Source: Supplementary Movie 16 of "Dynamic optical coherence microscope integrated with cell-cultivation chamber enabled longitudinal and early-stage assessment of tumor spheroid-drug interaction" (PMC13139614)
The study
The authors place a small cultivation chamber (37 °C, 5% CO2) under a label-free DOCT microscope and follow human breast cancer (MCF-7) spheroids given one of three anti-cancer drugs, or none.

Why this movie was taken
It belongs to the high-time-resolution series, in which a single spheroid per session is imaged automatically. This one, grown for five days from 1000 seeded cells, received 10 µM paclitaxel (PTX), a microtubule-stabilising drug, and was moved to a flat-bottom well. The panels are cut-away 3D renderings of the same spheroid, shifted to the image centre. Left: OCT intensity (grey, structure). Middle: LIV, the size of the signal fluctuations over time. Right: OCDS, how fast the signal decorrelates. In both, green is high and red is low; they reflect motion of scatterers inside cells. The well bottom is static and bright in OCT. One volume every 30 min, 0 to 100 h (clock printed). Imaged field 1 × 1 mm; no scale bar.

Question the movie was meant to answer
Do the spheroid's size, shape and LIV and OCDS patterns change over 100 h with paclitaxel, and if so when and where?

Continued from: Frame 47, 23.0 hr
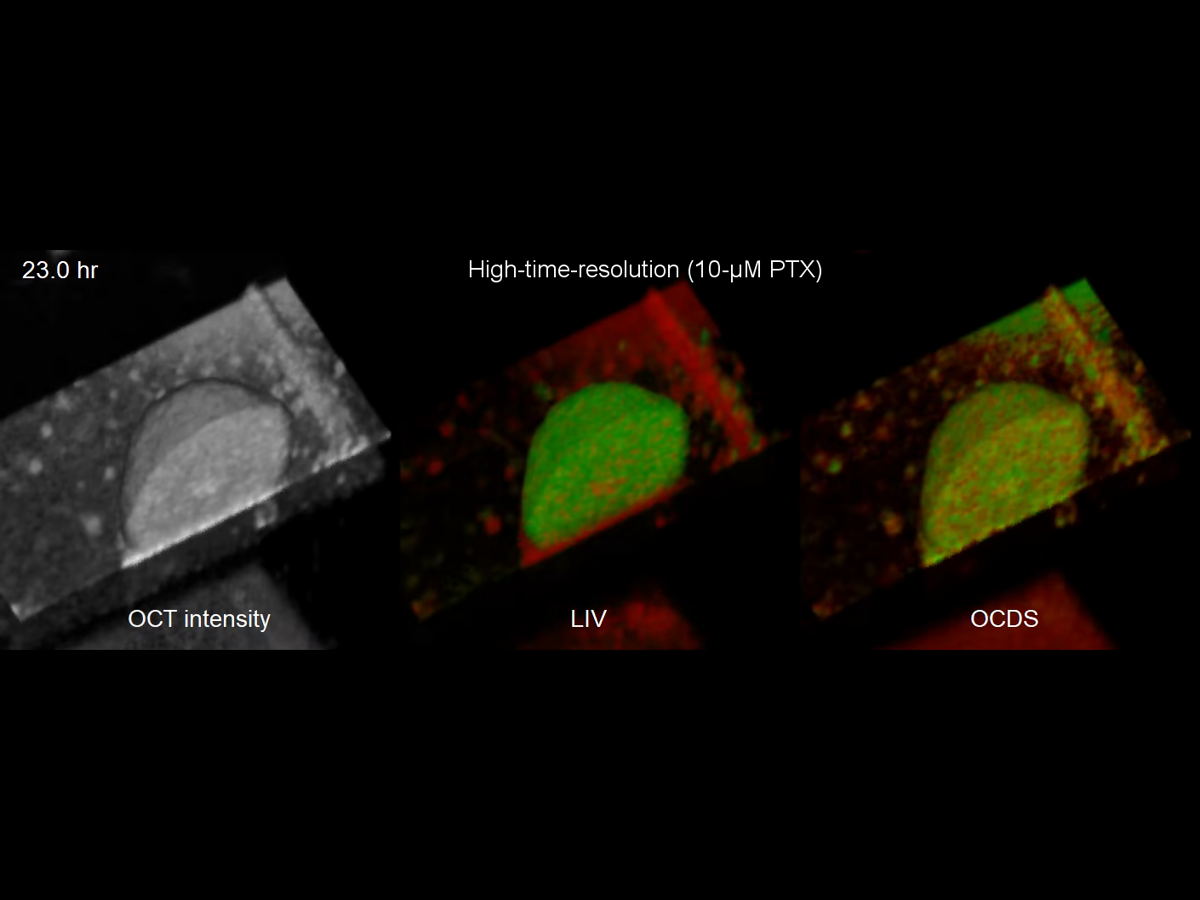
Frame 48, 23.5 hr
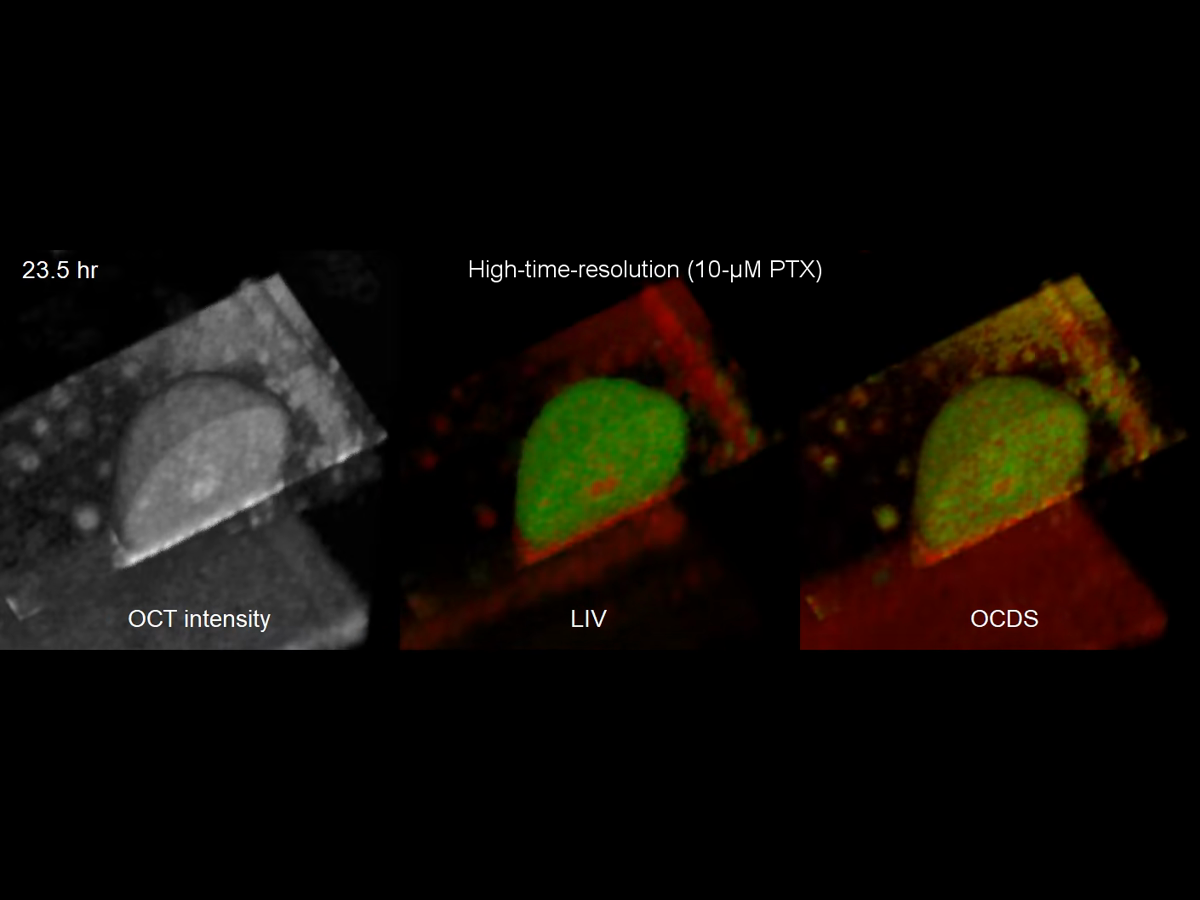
The quiet core is again distinct in all three signals within half an hour, so its cells had not revived at 23 h; the section had most likely just missed part of it. It is a compact patch in the lower middle that scatters strongly and is low in both LIV and OCDS, as at 20.5 to 22.5 h. Its return at a similar size gives no sign that the inactive region is spreading, and it still fits compacted, dying or dead cells or debris.

The view also changes in this volume: OCT brightness drops through the spheroid and the surrounding medium at once, the loose bodies look softer, and the surroundings shift. Cells cannot change their scattering together with the medium, so this is probably a change of focus or light path, and OCT brightness before and after 23.5 h should not be compared as biology.

Cells bordering the core keep higher OCDS than the mottled tissue farther out. The contrast is as large as before the dimming, and the static base swings to low OCDS in this same volume, so neither a weaker signal nor a uniform shift explains it. This supports slower outer cells, possibly because paclitaxel reaches the outside first.

LIV stays high elsewhere and the dome keeps its smooth surface, so the cells remain active and joined.

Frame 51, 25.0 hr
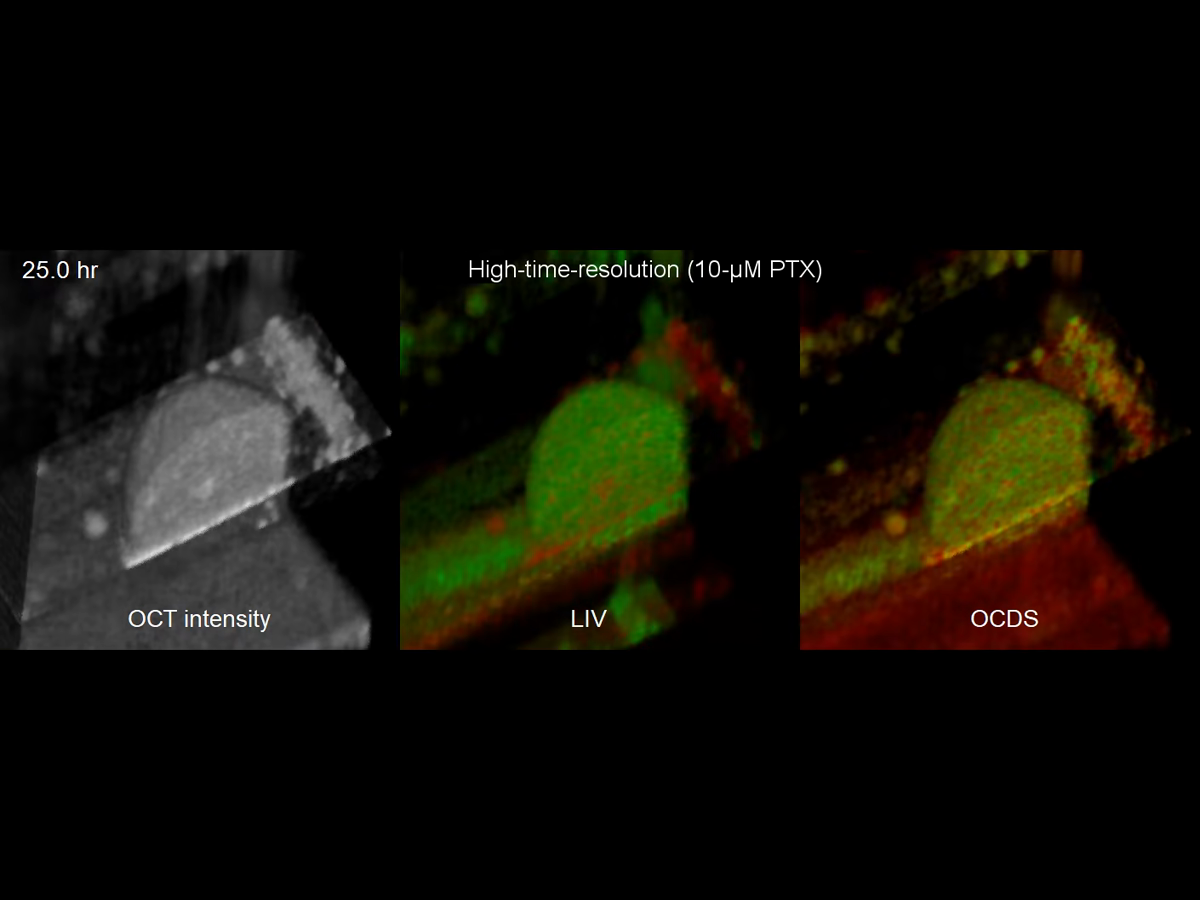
The cells' activity does not visibly change; the clear event at 25 h is physical. LIV jumps along the static well bottom and in strips beside and beneath the spheroid, after staying low there through 24.5 h. A plastic base has no metabolism, so movement of the well or medium, or an unstable volume, must add this signal. The nearest loose body and the side ridge keep their places relative to the spheroid, so the cells have not crawled and the spheroid has not rolled. A brief jolt during part of the scan would do this.

The quiet core stays compact and low in LIV at 24 h, shrinks at 24.5 h and is blurred at 25 h. The added motion or a new section could cause that, so I would not call it recovery.

OCDS mottling persists in the outer tissue, and the cells bordering the core are still faster than those farther out, clearly at 24.5 h and more weakly in the disturbed volume at 25 h. The pattern expected if outer cells slow first is therefore holding for now. The dome remains whole and smooth, so adhesion holds.

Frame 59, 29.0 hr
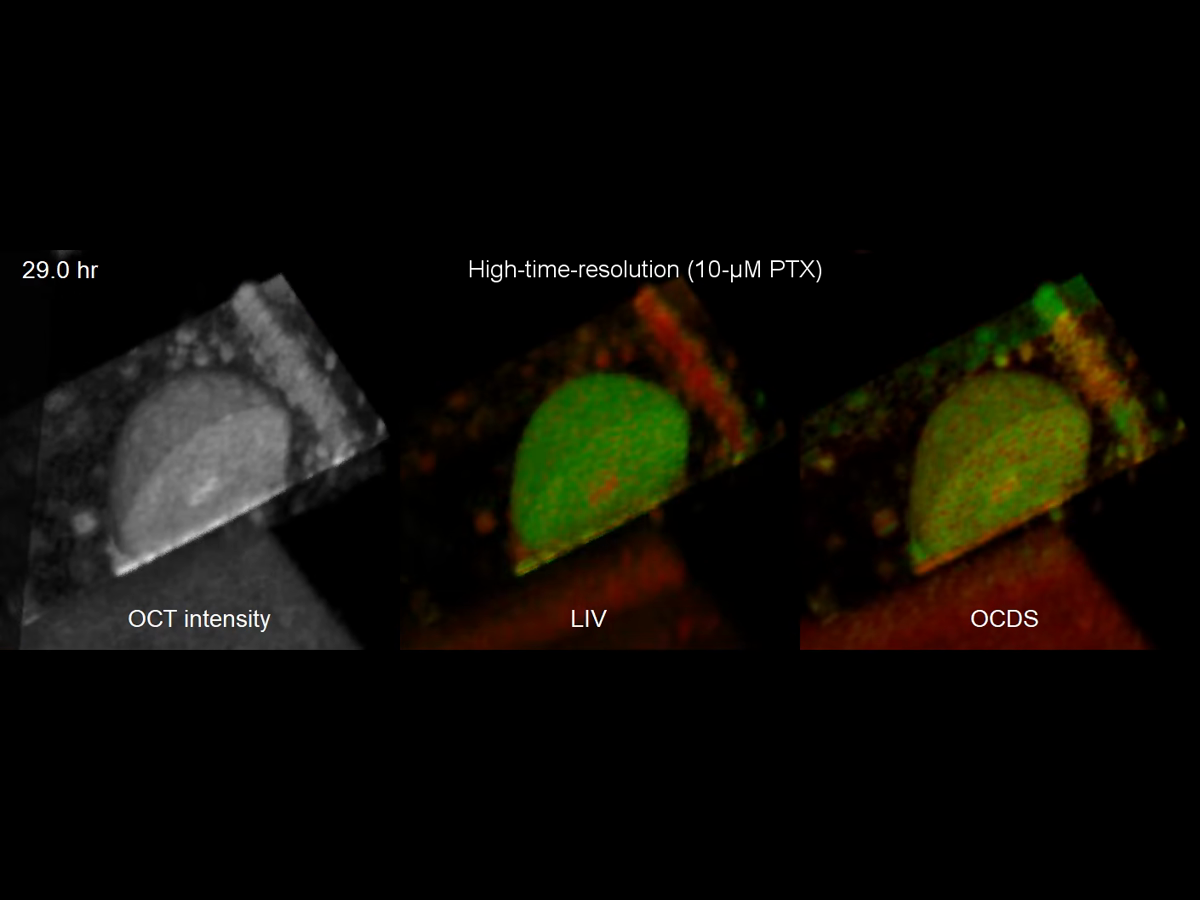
The cells keep their intracellular motion and their adhesion over these four hours, so the disturbance at 25 h left no lasting damage. By 25.5 h the stray LIV beside and beneath the spheroid is gone, while the spheroid's own LIV stays high and its dome smooth. That confirms a passing movement or an unstable volume, not a drug response. The spheroid is still enlarging slowly, now roughly a fifth wider than at the start.

The quiet core varies from 25.5 to 26.5 h, is nearly lost in LIV and OCT from 27 to 28.5 h, then is compact again at 29 h, strongly scattering and low in LIV. The field edge also shifts at 29 h, so a new section probably brought the same compacted cells or debris back into view; sudden death within half an hour is less likely.

OCDS keeps falling. Low-OCDS spots now cover more of the cut face than at 25 h, and the outer tissue remains slower than the cells bordering the core, which have also begun to fall. If paclitaxel is slowing organelle transport from outside, the effect is gradual. The static base swings in both LIV and OCDS here, so single volumes prove little, but this trend runs through many volumes.

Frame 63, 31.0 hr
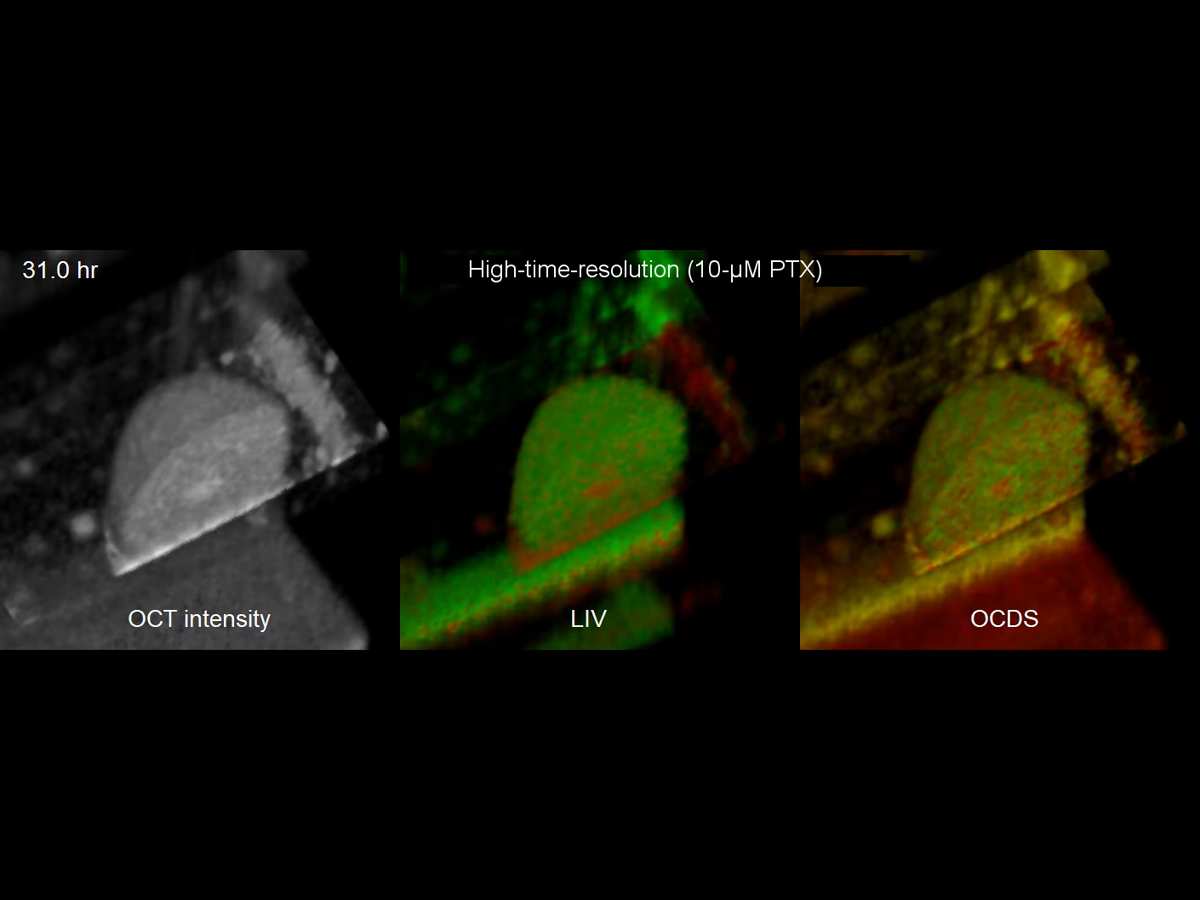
The spheroid's cells keep moving their contents and stay joined; the abrupt event at 31 h is again physical. LIV surges in the well bottom beyond the spheroid and among distant loose bodies, after staying low there from 29.5 to 30.5 h, and OCDS rises in the same places. Plastic and scattered debris cannot become metabolically active together. The nearest loose body and the strip directly under the spheroid stay low in LIV, so the disturbance probably lasted for only part of the volume scan, as a brief jolt would, and largely spared the spheroid.

The quiet core is compact at 29.5 h, low in LIV and OCDS, breaks up by 30.5 h, and is distinct again at 31 h. That is its usual variation, not spread or recovery.

The dome's LIV looks slightly duller and more speckled at 31 h. Paclitaxel could be slowing transport, but a single disturbed volume cannot show it. Size and smooth outline are unchanged.

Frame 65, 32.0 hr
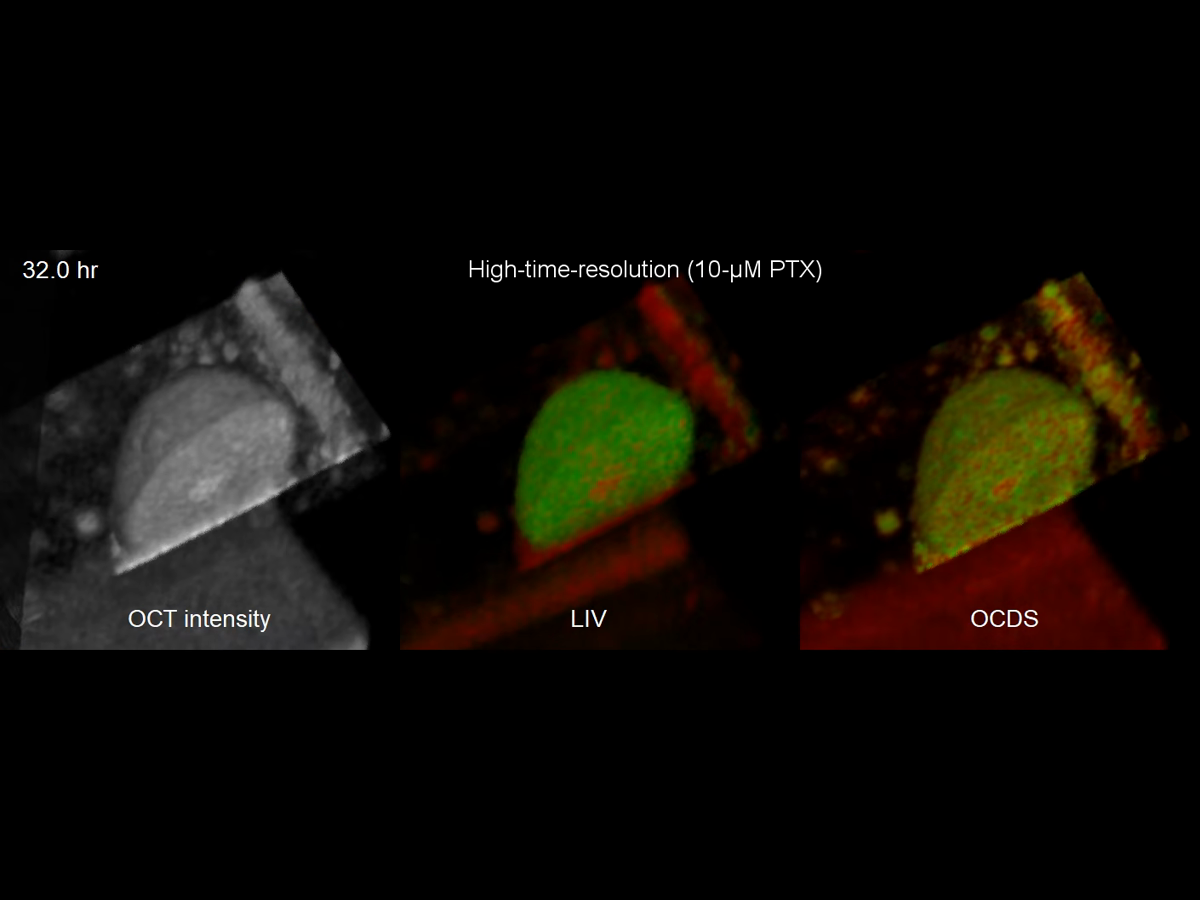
The spheroid's cells come through the jolt with motion and adhesion intact. By 31.5 h the stray LIV in the well bottom and among distant loose bodies is gone, and the dome's LIV is evenly high again, so its slight dullness at 31 h was most likely part of the disturbance rather than paclitaxel slowing transport. The outline is smooth, and the neighbouring loose bodies stay beside the spheroid.

The quiet core is present in both volumes, strongly scattering and low in LIV: compact at 31.5 h, more ragged at 32 h but clearly low in OCDS. This still fits a persistent pocket of inactive, compacted cells or debris, now somewhat larger than it usually was in the first day.

Cells around the core keep higher OCDS than those farther out in both volumes, even though the border looks mottled at 32 h. Outer tissue has lost roughly a fifth of its starting OCDS, measured across many volumes in which the base swung both ways. Slower outer cells are therefore the better reading. About 32 h into the record, the spheroid shows a modest loss of speed with little loss of LIV, as stabilised microtubules could cause by hindering transport, though nothing in the frames identifies the drug as the cause.

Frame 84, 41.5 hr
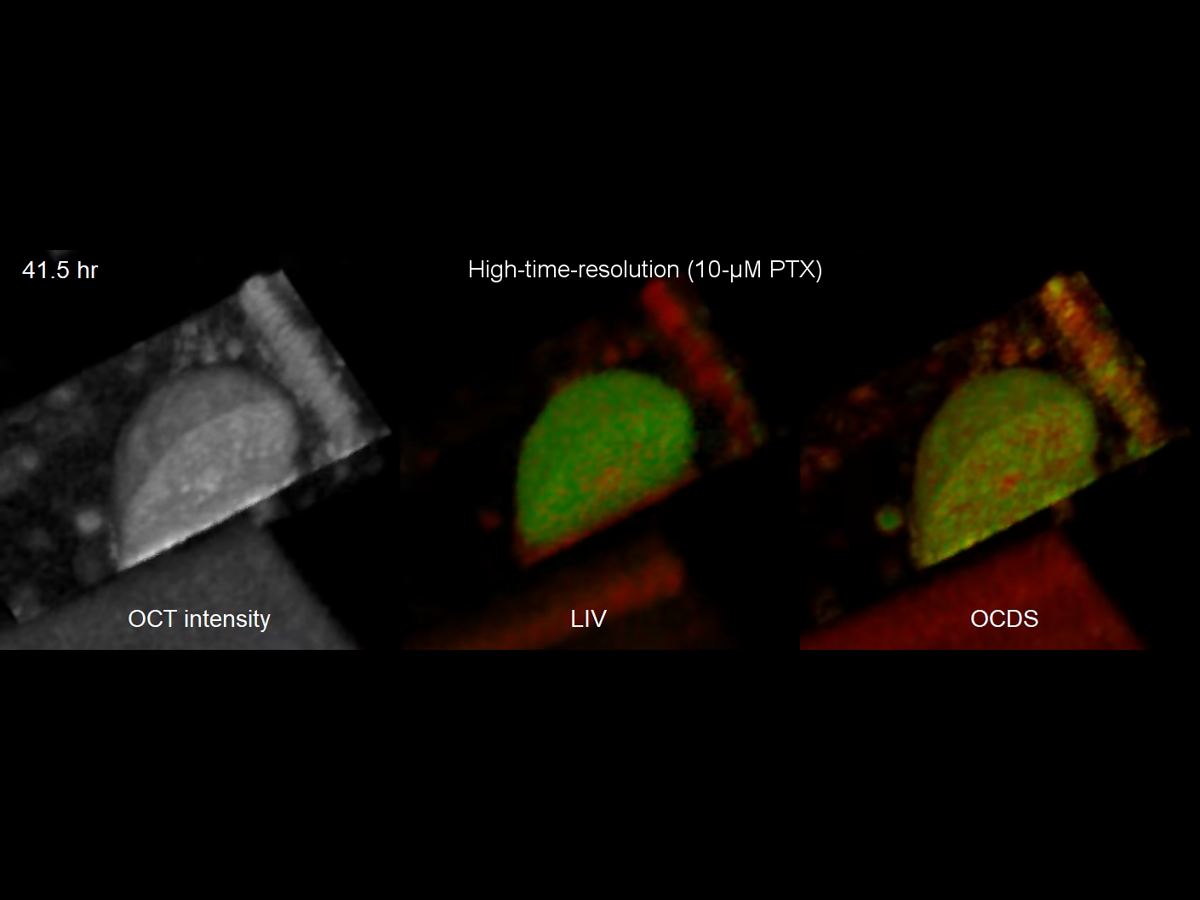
The spheroid's cells still move their contents and hold together at 41.5 h, without visible collapse, shedding or further enlargement: its width has hardly changed since 32 h. Growth may be stalling as cells stop dividing, as expected under paclitaxel, though loss of division is not itself visible. The field edge creeps and the cut face meets the outer surface differently, so the section has probably shifted gradually.

The quiet core is a little weaker at 35 to 37 h, compact and strongly scattering at 38.5 and 40 h, and more broken in LIV at 41.5 h while staying low in OCDS. Its OCDS has dropped further, and the tissue immediately beside it is now slower than before. The inactive region may be widening slowly.

The faster tissue therefore survives as a narrower, weaker ring between this slowing centre and the outer cells, even while the static base swings low, then high. Outer OCDS is no longer falling. Slowing now seems to be reaching the deep cells, perhaps through later drug arrival, poorer oxygen supply or both.

LIV is still high across the dome but a little lower than at 32 h. The extra specks at 41.5 h are slight and must persist before they count as a drug response.

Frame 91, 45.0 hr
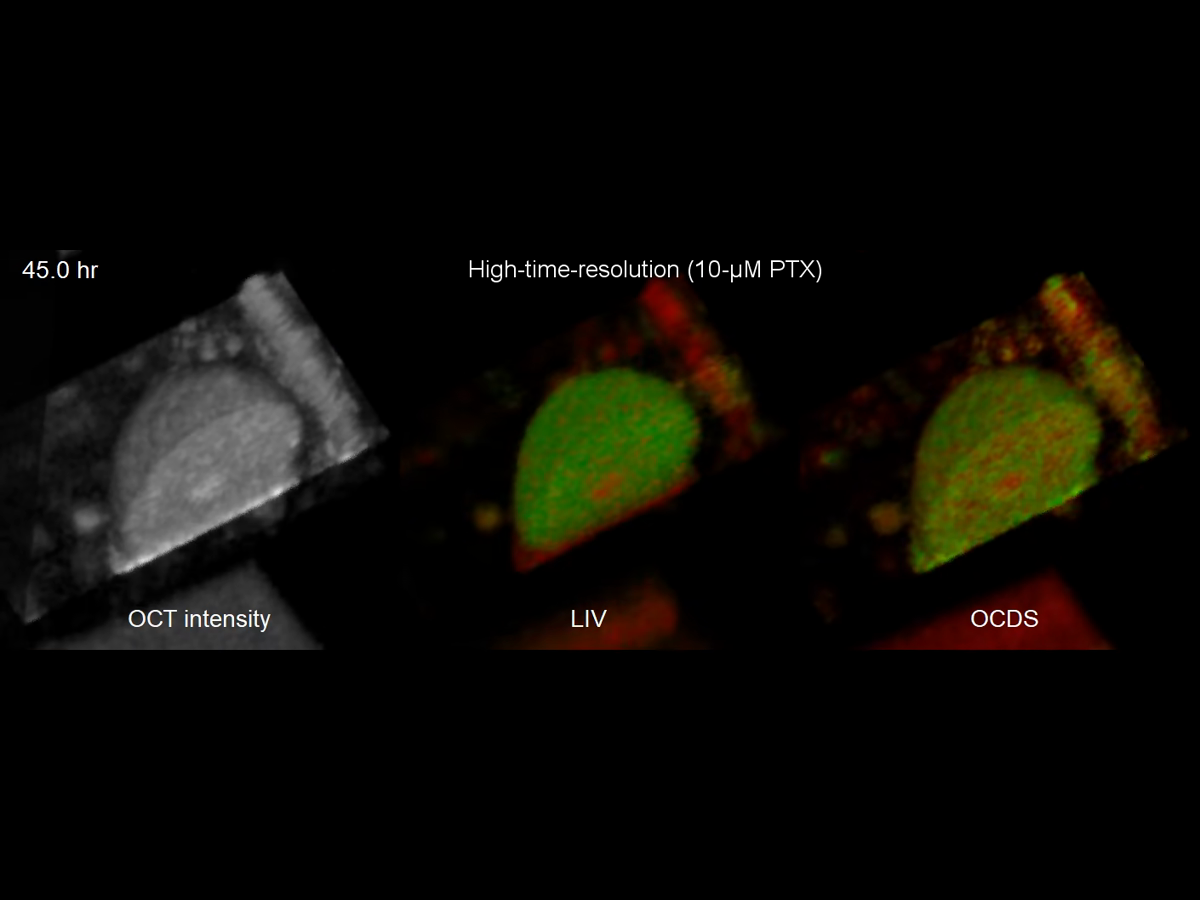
The spheroid's cells stay joined and mostly active, but LIV is slowly declining across the tissue. Fine low-LIV specks dot the cut face and dome in most volumes from 42.5 to 45 h, including ones without an obvious disturbance; the very low ones are no more numerous than earlier. What has changed is the general level, which has slipped a little below its value at 32 h in both dome and interior. Such a diffuse fall suggests weaker motion in many cells rather than death of a few, as impaired transport under paclitaxel might produce. A softer OCT signal could contribute.

The quiet core pulls together from broken spots into a compact patch by 42.5 h and is an oval at 45 h, strongly scattering and low in LIV and OCDS. In both maps it is now usually larger than in the first day, so the inactive region seems to be expanding slowly.

LIV surges along the far field edge at 44.5 h, then mostly fades there by 45 h, while the nearest loose body brightens and blurs. Passing movement of the well or medium explains both better than metabolism. Low-OCDS mottling persists, and the faster ring around the core is weak: slowing is no longer confined to the outside.

